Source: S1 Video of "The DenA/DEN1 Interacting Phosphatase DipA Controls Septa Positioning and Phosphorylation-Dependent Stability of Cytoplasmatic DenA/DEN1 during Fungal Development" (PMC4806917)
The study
The authors ask how the stability of DenA, an enzyme that removes the ubiquitin-like protein Nedd8 from other proteins, is controlled during fungal development. DipA was found among proteins co-purified with DenA, and the pair is examined in living hyphae.

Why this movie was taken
It is a live bimolecular fluorescence complementation (BiFC) experiment. DenA carries one half of YFP and DipA the other half, in a strain lacking the native denA gene; YFP signal (shown green) reports places where the two proteins are together. Red shows two things: nuclei, by RFP-tagged histone H2A, and membranes, including septa (the cross walls between compartments), stained with FM4-64. Single-panel fluorescence time lapse of hyphae, 63x oil objective. Average interval about 10 s; the caption gives 17 frames (the file has 18), so roughly 3 min. No clock is printed. Scale bar 5 µm.

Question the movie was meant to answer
Where in the hypha is the DenA-DipA signal found relative to the red-marked structures, and does its position change over time?

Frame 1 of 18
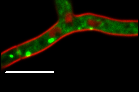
The hypha is a walled tube whose compartments hold several nuclei in shared cytoplasm. Cross walls (septa) divide it, and in *Aspergillus* these generally keep a central pore through which material can pass. DenA strips Nedd8 from proteins, including the cullins of ubiquitin ligases, and DipA is a phosphatase that could act on DenA and so affect its stability. YFP forms only where the two proteins come close enough for its halves to join. Because that joining is usually close to irreversible, a spot shows where a joined pair now is, not necessarily where it formed or whether DipA is acting on DenA.

At the start, DenA-DipA pairs are concentrated in a few compact cytoplasmic foci above a fainter, grainy cytoplasmic signal, part of which may be autofluorescence. The largest focus lies just beside a histone-marked nucleus, without filling it; the three nuclei show little YFP. Another focus sits against the plasma membrane near the septum, one lies in the neighbouring compartment, and weaker signal coincides with the middle of the septum, around where a pore would be. Smaller foci lie near the membrane past the branch point. The foci could be protein assemblies or pairs bound to organelles; their movement may help tell whether they are tethered or carried.

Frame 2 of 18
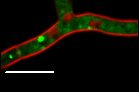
The large DenA-DipA foci are mobile, while the pairs at the septum stay put. The bright focus that sat beside the nucleus is no longer there, and one of similar size now lies against the opposite plasma membrane, closer to the septum. If it is the same body, it moved about 1 µm in roughly 10 s. The focus near the septum has also gone from view, so the two could instead have swapped identity or merged, or one could have left the focal plane.

The adjacent nucleus barely shifted, and the focus in the neighbouring compartment stayed nearly in place, which argues against bulk cytoplasmic flow. Motors in *Aspergillus* can run faster than 1 µm/s, so this net step could reflect a brief carried run, or diffusion of a loosely held body. Contact with the nucleus therefore looks transient for this focus. Weak signal persists at mid-septum, suggesting some pairs are anchored around the pore.

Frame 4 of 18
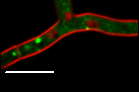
The large DenA-DipA focus slows and jitters near the same plasma membrane: it shifts about 0.4 µm toward the septum and dims, then slips back about 0.1 µm and brightens again over the next 10 s. The dimming suggests that it also moved partly out of the focal plane. The two nuclei along the main hypha drift about 0.2–0.3 µm toward the septum while the walls stay fixed, but mostly in the second interval, when the focus slips the other way. Shared cytoplasmic drift therefore does not explain its step. Across the septum, the neighbouring focus moves nearly 0.5 µm in the opposite direction, also approaching the cross wall, so one stream through the pore cannot explain both. It remains in its own compartment, and nothing is seen crossing.

A small focus brightens briefly against the opposite plasma membrane and then fades, and a fainter, diffuse focus now lies between the large one and the septum. The latter was absent 10 s earlier, so it more likely rose into the focal plane than assembled there. Pairs at mid-septum persist weakly, and the focus near the nucleus past the branch keeps its membrane contact, suggesting that some pairs are tethered while others roam.

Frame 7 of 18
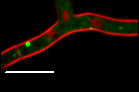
The large DenA-DipA focus moves back and forth rather than travelling steadily. It first shifts about 0.6 µm toward the nearest nucleus, then reverses about 1.6 µm toward the septum in roughly 10 s, and finally almost stops against the plasma membrane. That nucleus barely moves meanwhile, so bulk flow cannot explain the reversal. Motor-driven runs with pauses, perhaps on a carrier organelle, are plausible, but 10 s sampling cannot exclude diffusion. The fainter focus near the septum disappears as the large one arrives: it may have merged with it or left the focal plane.

Across the septum, the neighbouring focus fades without crossing, probably by leaving focus, since the large focus stays bright. Pairs at mid-septum persist. Past the branch, the membrane-side focus advances about 0.35 µm alongside its nucleus, so my earlier idea of a fixed membrane tether looks too strong; it may be linked to the nucleus or share its local drift. Farther along, another focus becomes distinct, probably entering the focal plane.

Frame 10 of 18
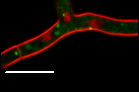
The large DenA-DipA focus stays almost still against the plasma membrane for about 20 s, then is lost within the next 10 s, leaving only a dim, blurred patch nearby. It most likely moved out of the focal plane; dispersal into the cytoplasm is less likely but possible. It probably did not break up to make the small foci now seen around the branch point, because the first of those, beside the nearest nucleus and in the branch, were visible while it was still bright. The nearest nucleus meanwhile drifts about 0.5 µm toward the septum, and the large focus did not follow while it was in view.

One small focus now touches the branch nucleus. Another lies at the branch corner, where a membrane-side focus was seen 10 s earlier; which of the two that earlier focus became cannot be told at this sampling.

Across the septum, the neighbouring focus sharpens and moves about 0.3 µm toward the cross wall without crossing, so its earlier fading was indeed loss of focus. The mid-septum signal persists, roughly twice as bright as the fading diffuse cytoplasm, in keeping with pairs held around the pore. Past the branch, the nucleus drifts about 0.2 µm while the membrane-side focus stays put, so I would now favour a membrane tether over a link to the nucleus.

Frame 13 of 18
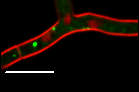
The large DenA-DipA focus had not dispersed. It reappears brightly beside the dim patch it left within 10 s, so loss of focus explains its absence. It then moves about 0.75 µm toward the nearest nucleus within roughly 10 s, and slips about 0.25 µm partly back, without reaching it. The nucleus barely moves, so the focus moves independently, by short motor-driven runs or by diffusion.

Smaller foci behave differently, creeping along the plasma membrane. The one at the branch corner sharpens against the membrane and slides about 0.35 µm in 20 s toward the same nucleus. The one past the branch shifts about 0.2 µm while its nucleus hardly moves, so its membrane association is mobile, not the fixed tether I favoured. A second, weaker focus then appears about 0.4 µm from it along the same membrane, having either separated from it or joined it there. Loose attachment to cortical structures is one possibility.

The focus touching the branch nucleus disappears within 10 s, and weak signal overlaps the edge of the nearest nucleus briefly, so both contacts look transient. Across the septum, the neighbouring focus retreats about 0.3 µm and dims. Mid-septum signal persists.

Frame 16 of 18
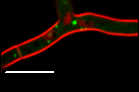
The large DenA-DipA focus makes a long directed run past the nearest nucleus and through the branch point. Assuming it is the same body, which its size and brightness and the vacated position support, it covers about 3 µm in 10 s, then continues more slowly, 0.6 and 0.9 µm per interval, to lie between the branch nucleus and the one beyond. Meanwhile the farther nucleus migrates about 1 µm the other way, toward the branch. These opposite movements rule out simple bulk flow, and the long one-way run now favours motor-driven transport over diffusion, perhaps on a carrier organelle. That nucleus moves as a whole, lengthening only slightly, from about 1.5 to 1.8 µm, and a histone-poor gap, perhaps its nucleolus, now separates two lobes. It is probably being pulled along; mitosis cannot be inferred.

The two membrane foci beside it slide only about 0.3 µm toward the branch as the nucleus moves on, so they are held mainly at the membrane rather than by the nucleus. Smaller pairs appear beside the nearest nucleus. One comes to overlap its histone signal, although it could lie above or below rather than inside. The branch-corner focus slides back about 0.3 µm along the membrane, then stops. Mid-septum signal persists, and the neighbouring focus stays in its compartment.

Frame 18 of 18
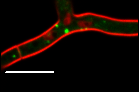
The large DenA-DipA focus reverses, so its long run was not one-way delivery. It travels about 1.35 µm across the mouth of the branch to the opposite plasma membrane within 10 s, then shifts only about 0.2 µm. The nearby nuclei barely move, which again argues against bulk flow. Runs, reversals and pauses would suit a carrier moved by opposing motors, as known for *Aspergillus* early endosomes (PMC4148197); later work describes DipA itself as an endosomal phosphatase (PMC12991151). No tracks or carrier are marked here, however, and this step alone could be diffusion.

The branch-corner focus and the pair beside the farther nucleus hold their places at the membrane, while the signal overlapping the nearest nucleus dims without vanishing. The farther nucleus has stopped advancing, and its two lobes now join around the histone-poor gap, which fits one nucleus with an internal region free of chromatin rather than two separating bodies.

Faint mid-septum signal persists, and no focus was seen crossing. Over the movie, DenA-DipA pairs thus combine roaming cytoplasmic foci with steadier membrane and septal sites; nuclear contacts are mostly brief.

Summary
DenA can strip Nedd8 from proteins, and DipA may control its stability by dephosphorylation. YFP forms where the two come together and then stays essentially locked, so this movie follows joined pairs, not binding or enzyme activity. At 0 s, pairs formed a few bright cytoplasmic foci, with weaker signal at the plasma membrane and mid-septum. A large focus beside a nucleus was gone by 10 s, and a similar one then lay against the opposite membrane. It moved back and forth until about 60 s, stayed nearly still until 80 s, dropped from view at 90 s, probably by leaving the focal plane, and was bright again at 100 s. If it is the same body, it then ran about 3 µm past the nearest nucleus between 120 and 130 s, continued through the branch until 150 s, and reversed to the opposite membrane by 160 s. Nuclei mostly drifted slowly and independently, but the one past the branch migrated about 1 µm toward it between 120 and 150 s, against the focus's run. Smaller membrane foci crept. The neighbouring compartment's focus shuttled near the septum without visibly crossing.

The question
The movie answers this partly. DenA-DipA pairs are mainly in cytoplasmic foci, some touching the plasma membrane or lying beside nuclei, with weak signal at mid-septum in every frame. Position clearly changes: the large focus lies on the septal side of the nearest nucleus in frames 4 and 13 and beyond it, at the branch, in frame 18. Nuclear contacts are mostly brief, and the interior of the nearest nucleus is usually darker than the cytoplasm around it. Faint signal overlaps that nucleus briefly in frame 11 and again in frames 16–18, but a single plane cannot place it inside. In earlier work DenA-GFP itself was found in cytoplasm, in nuclei and on either side of septa (PMC3567183), so the joined pairs seen here may mark mainly its non-nuclear pool. Identities between frames are inferred, and without BiFC controls here, faint signal could include background.

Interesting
1. The large focus runs, pauses and reverses independently of nuclei. Pairs may ride a carrier driven by opposing motors, such as an early endosome. The paper's companion movies, sampled about every 3 s, support transport: in the mitochondria movie, foci keep one direction for several frames at about 0.1–0.5 µm/s, some reverse, and foci pass each other while the mitochondria stay nearly in place. DipA is described as an endosomal phosphatase needed for peroxisomes to ride endosomes (PMC12991151), but long peroxisome runs reach about 1.7 µm/s (PMC9882315), faster than these net speeds. Fairly confident of transport, moderately at most of the carrier. Test: endosome and peroxisome markers, microtubule depolymerization, and kinesin-3, dynein or Hook-adaptor mutants.

2. Weak signal stays at mid-septum throughout, about twice the diffuse cytoplasmic level, while the neighbouring focus approaches without crossing. Pairs may be held at the pore, or the pore may restrict large bodies. Moderate confidence in the site, low in the mechanism: the signal is weak and the movie short. Test: co-image a pore or Woronin-body marker, with z-stacks and non-interacting BiFC controls.

3. The diffuse cytoplasmic signal falls by about 70% over the movie and the mid-septum signal falls in step. The large focus dims too, apparently less, but its saturated core hides part of the loss. Bleaching is the simplest reading, since membrane staining rises meanwhile; slow exchange between foci and cytoplasm is possible but not shown. Low confidence in exchange. Test: unsaturated imaging, bleaching controls, and photobleaching recovery of singly tagged DenA and DipA.

